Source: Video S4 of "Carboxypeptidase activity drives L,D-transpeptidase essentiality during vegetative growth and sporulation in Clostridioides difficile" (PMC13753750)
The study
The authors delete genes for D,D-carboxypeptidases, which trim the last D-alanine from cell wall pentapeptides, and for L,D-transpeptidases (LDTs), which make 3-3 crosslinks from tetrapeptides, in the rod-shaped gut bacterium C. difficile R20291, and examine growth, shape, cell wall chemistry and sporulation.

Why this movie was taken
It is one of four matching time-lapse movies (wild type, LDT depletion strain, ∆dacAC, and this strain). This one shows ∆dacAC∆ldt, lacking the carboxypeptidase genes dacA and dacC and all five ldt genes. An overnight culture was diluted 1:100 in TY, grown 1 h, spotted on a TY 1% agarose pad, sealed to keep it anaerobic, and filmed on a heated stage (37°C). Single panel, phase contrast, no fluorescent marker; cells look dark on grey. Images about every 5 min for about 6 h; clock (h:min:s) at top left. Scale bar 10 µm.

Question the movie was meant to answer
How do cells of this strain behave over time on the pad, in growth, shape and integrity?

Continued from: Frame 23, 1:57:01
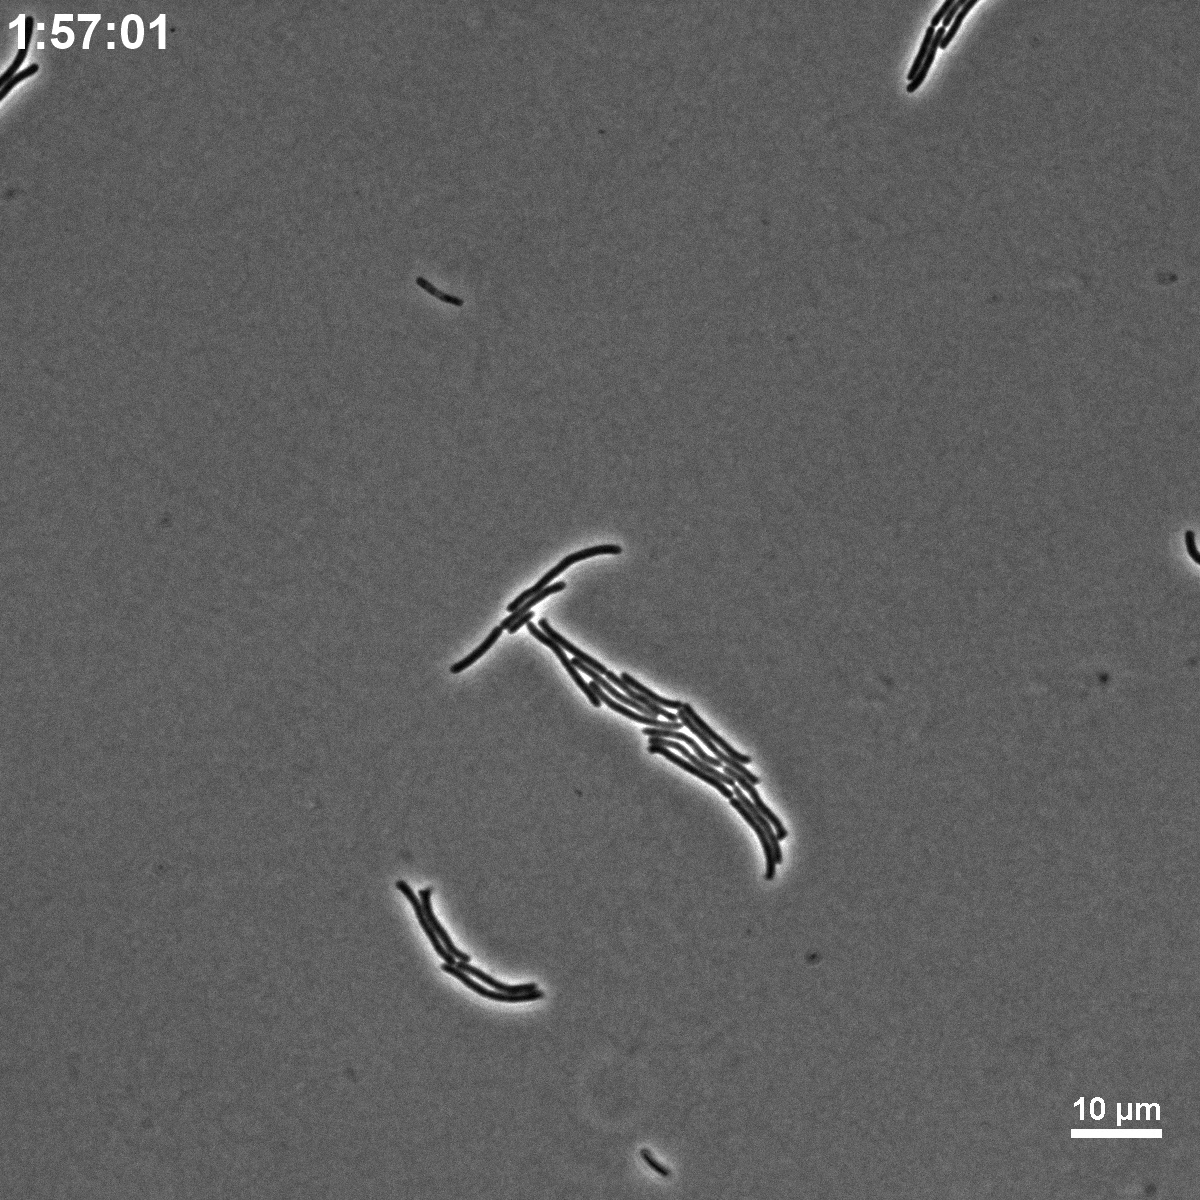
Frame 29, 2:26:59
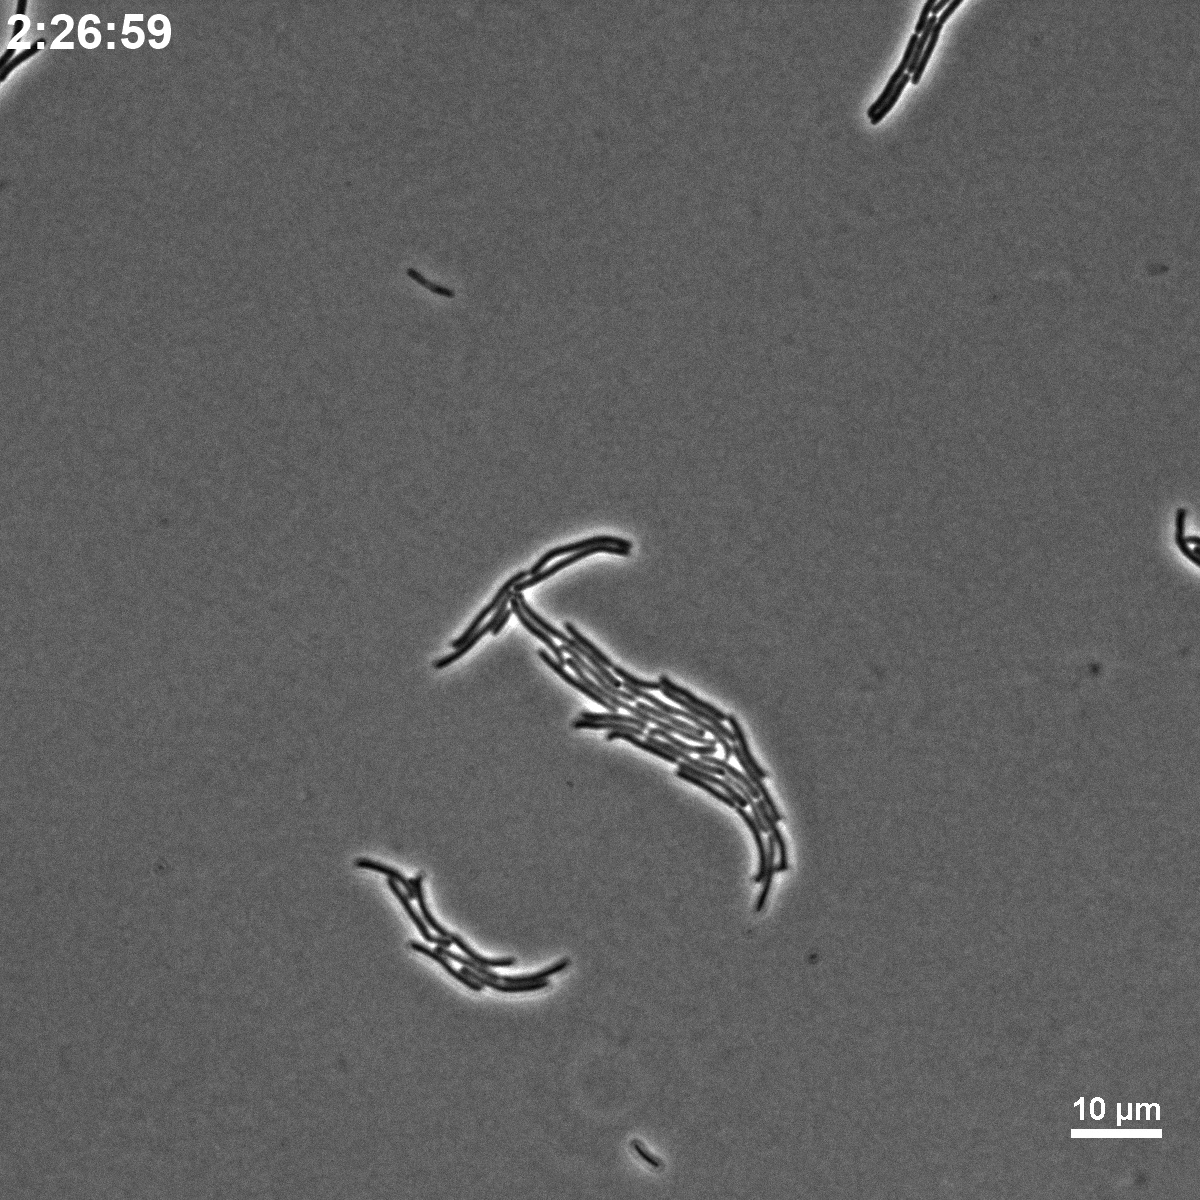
The dividing cells keep growing and separating without visible lysis, so the wall made without DacA/DacC or LDTs has now supported a third division in the isolated rod's lineage. Its four cells become about eight, and their combined length rises from about 40 to 55–60 µm in 30 minutes. That implies a doubling time of roughly 50–60 minutes, perhaps a modest slowing, though overlap makes lengths uncertain. One daughter splits off near 2:02 and swings outward, probably pivoting on residual septal wall.

The merged colony widens more than it lengthens, as daughters slide between neighbours and buckle into a spindle-shaped raft; adhesion and crowding probably resist extension. Its interior cells look paler, but overlapping phase halos could cause this, so it does not establish leakage.

The flared old pole in the lower colony has begun to split into two horns, so this is developing outgrowth rather than a fixed scar or septal remnant. On the raft's left edge, an outer pole that was slightly knobbed at 1:47 has become a hook since about 2:02. Two separate lineages therefore lose control of shape at poles while their cell bodies stay slender.

The uppermost and lowest rods remain the same length. The uppermost has faded further, fitting slow loss of cytoplasm from a dead cell.

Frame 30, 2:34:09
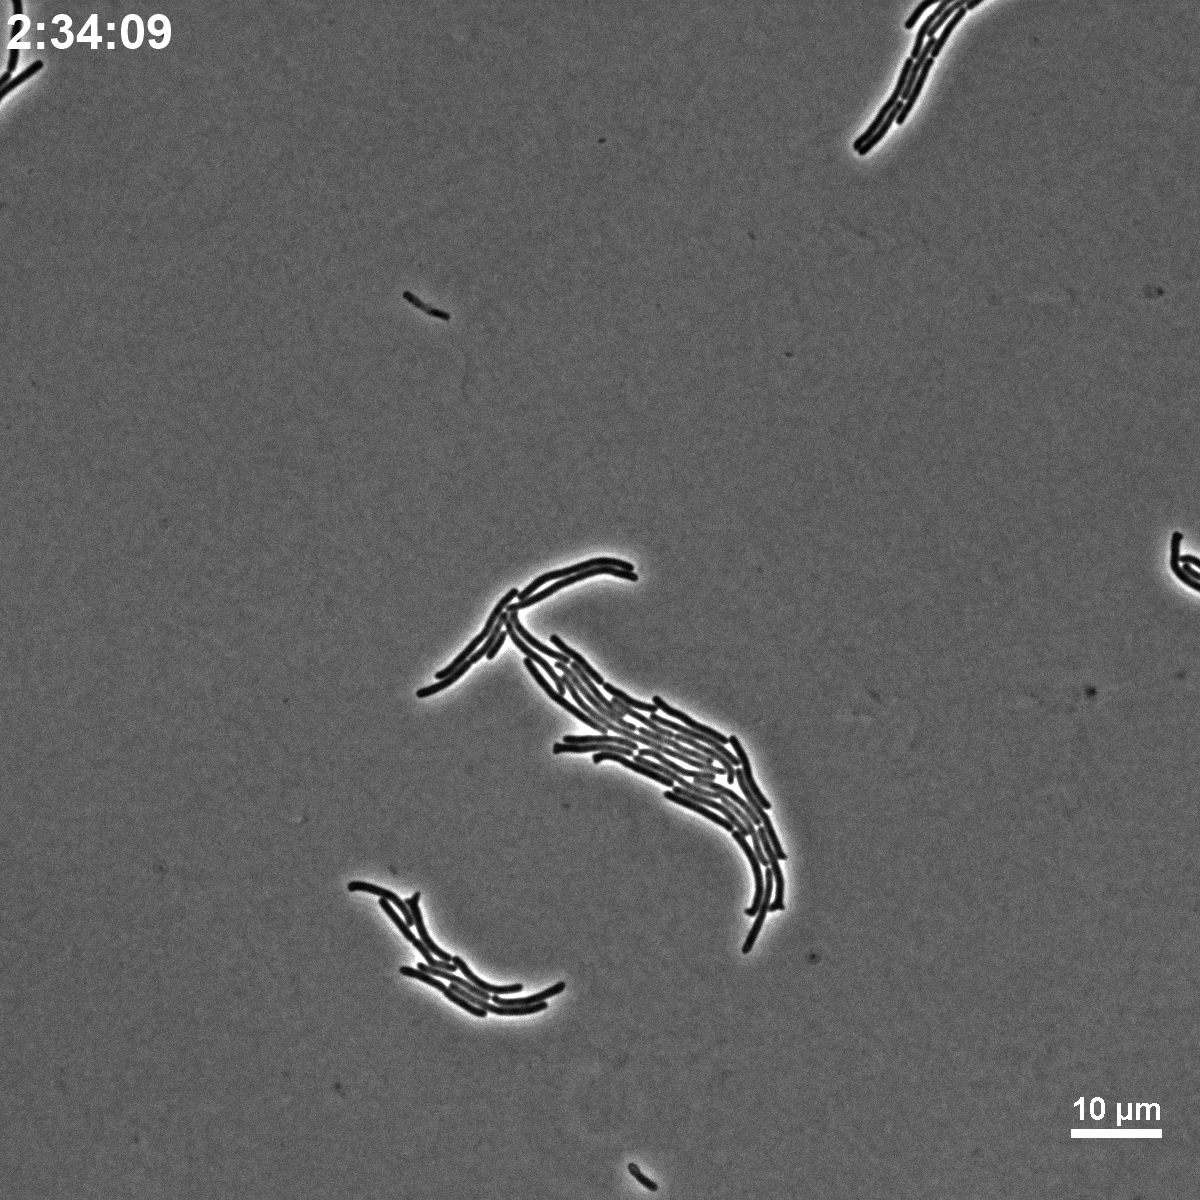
The dividing cells keep elongating and remain intact, but several now have misshapen poles. The lower colony's old pole is now a clear fork with a pointed horn about 1 µm long, and flared or hooked tips appear on cells at the raft's left edge and trailing end. Sharper focus makes them easier to see; the fork and the left-edge hook were already developing. Because the fork grew on a pole that was once rounded, uneven splitting of a fresh septum cannot explain it. Wall growth started at the wrong place, as in branching *E. coli* that lack D,D-carboxypeptidases, is the more likely reading, but the mechanism here is a guess.

The 11 µm arm's descendants and the raft's trailing end push outward by about 2–3 µm. The lower colony's ends stay put while cells slide sideways, so growth there is modest or hidden by overlap. Pale interior raft cells keep crisp outlines, favouring a crowding-related phase effect over leakage.

The 3 µm sibling and both isolated rods still do not grow. The uppermost keeps dark ends around a pale middle, suggesting partly lost cytoplasm inside a wall that keeps its shape.

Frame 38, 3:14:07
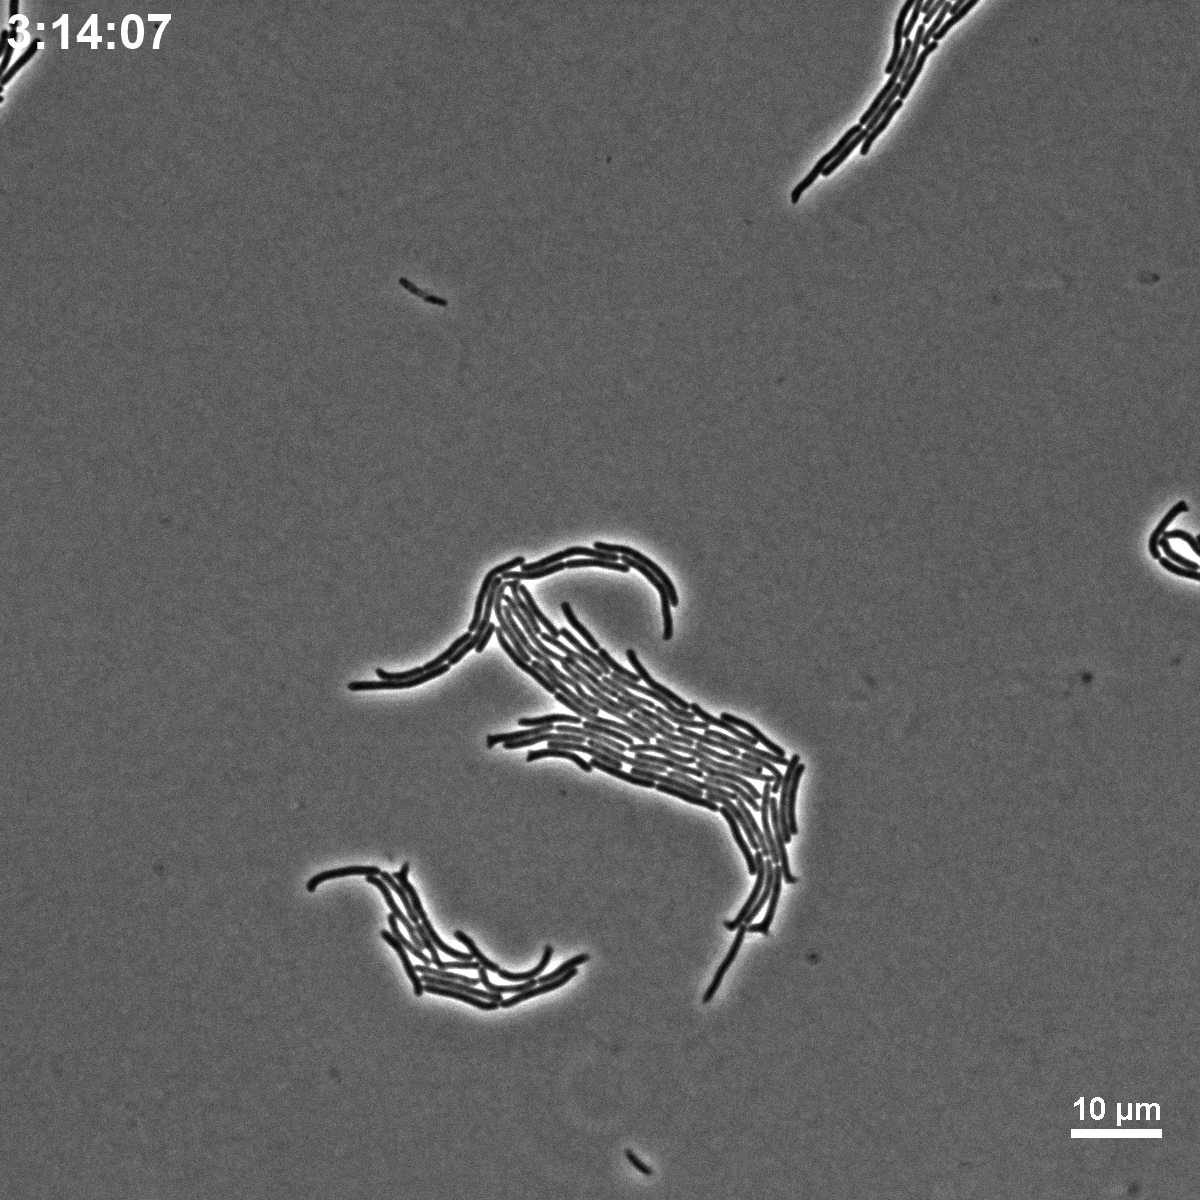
The dividing cells remain intact and keep elongating and dividing, so a wall built without LDTs or DacA/DacC still supports mass growth after more than three hours. The raft's two free arms lengthen from about 14 µm to 21-24 µm each, and its trailing tip advances about 8 µm. Part of that gain is probably cells sliding end to end, so it does not give a clean growth rate.

Crowded cells resolve the pressure sideways: the raft widens, one arm curls back toward it, and cells at its outer corner buckle and splay against their neighbours. The lower colony, which I judged slow at 2:34, now also extends its ends, so overlap was probably hiding growth.

The forked and flared poles persist for 40 minutes without bursting, and the fork's horn stays about 1–1.5 µm long. Polar wall is largely inert in other rods, but this pole was rounded before it forked, so some wall insertion or remodelling must have occurred there. Its recent steadiness shows that the outgrowth is slow, not that it is a relic of division.

The 3 µm sibling and both isolated rods still do not grow, and the uppermost keeps its pale middle.

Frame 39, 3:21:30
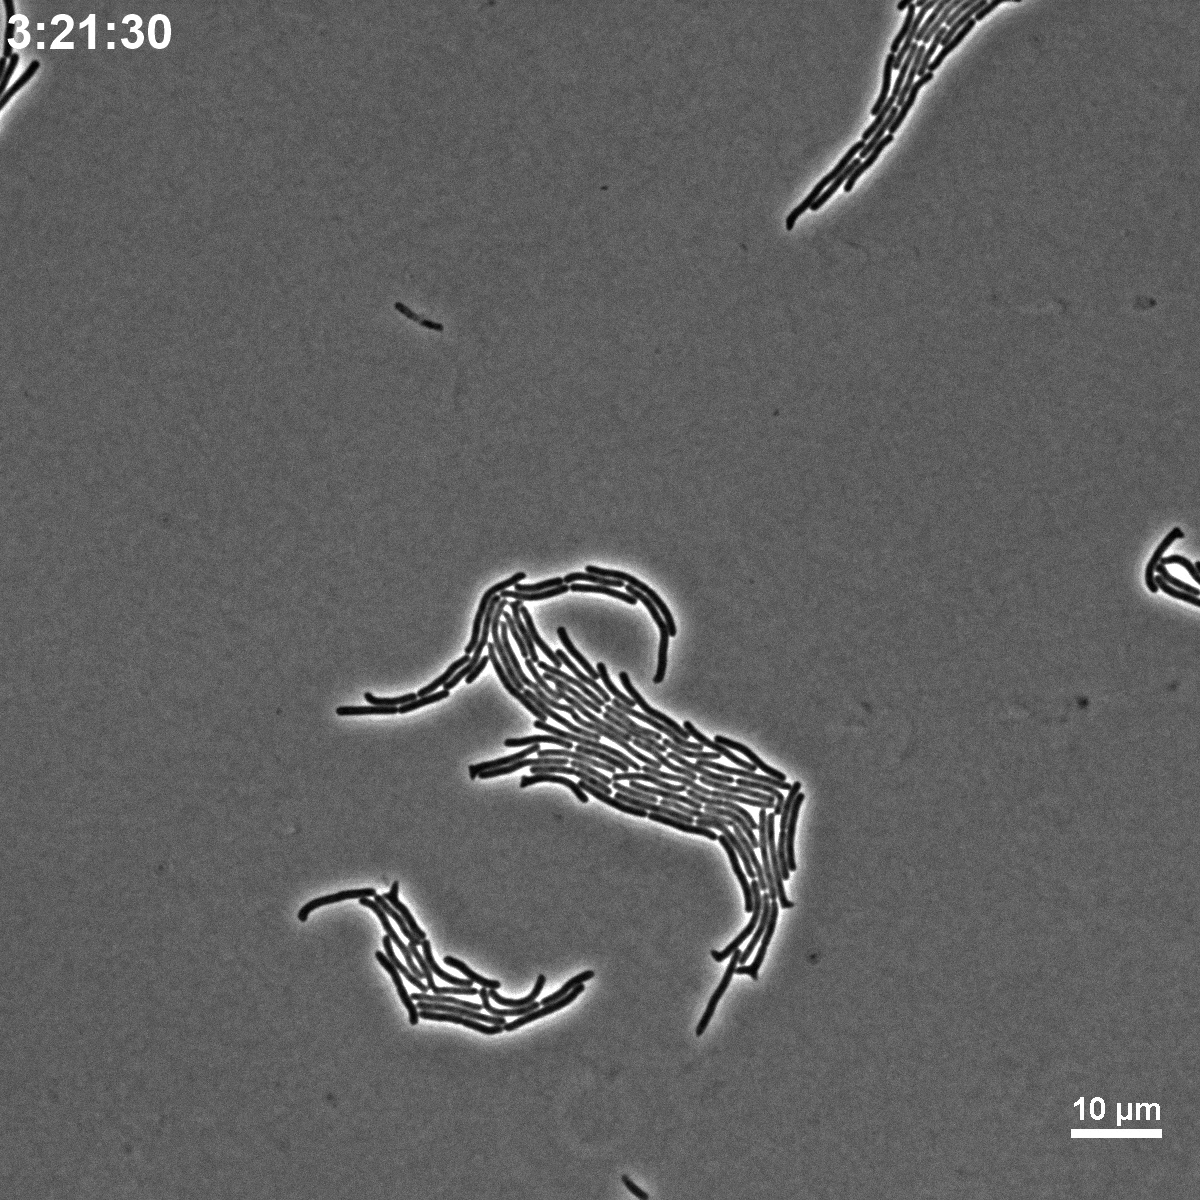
The dividing cells keep growing and separating without lysis, and misshapen poles evidently do not stop them. In the lower colony, the cell with the forked pole, a continuous curved rod at 3:14, now breaks at a cleft into two shorter cells. One keeps the fork as its old pole. The cell body therefore still placed, built and split a septum, so the wall fault is local to that pole rather than a general loss of division control. A neighbouring U-shaped cell also separates, and its halves are already offset.

After allowing for stage drift, the raft's curling arm pushes its tip back toward the raft by about 2 µm, while the other free ends advance about 1 µm or less. Growth elsewhere is probably absorbed by sliding. The raft's upper flank loosens, with wider gaps and more poles splaying outward, as crowding wedges cells apart. Its interior cells keep crisp outlines.

The uppermost rod remains unchanged, with its pale middle.

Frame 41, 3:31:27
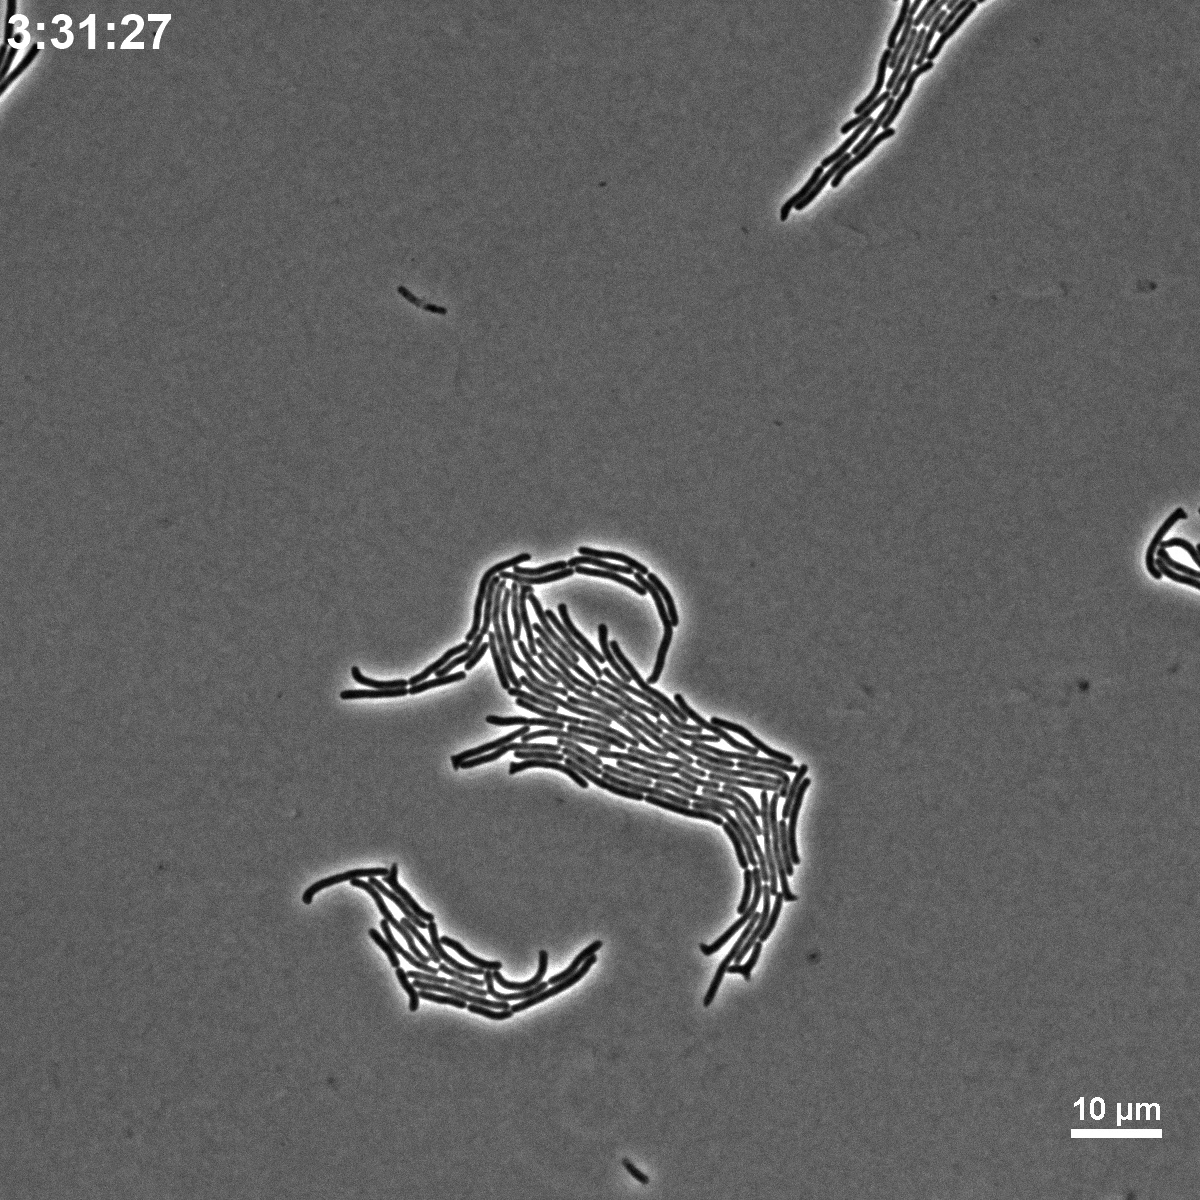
The cells are still elongating and dividing without visible lysis, but the colonies now rearrange mainly as neighbours slide past one another. The raft's trailing cell shows this best: after allowing for stage drift, its free end retreats about 1.5 µm while the tips beside it, including a flared one, advance about 2 µm. The cell is not shrinking; it is being drawn alongside its neighbours, probably by adhesion or the thin fluid film on the pad. This supports my caution at 3:14 that tip movement is not a clean measure of growth.

The curling arm's tip advances about 2 µm and reaches the raft's flank, enclosing a pocket of pad. At the raft's opposite side, a flared-pole cell is pushed outward by a similar distance, its pole still unburst.

Long cells at the lower colony's outer flank and the raft's inner bend have each broken into two at a cleft, so septation and separation continue under crowding. The two isolated rods still do not grow.

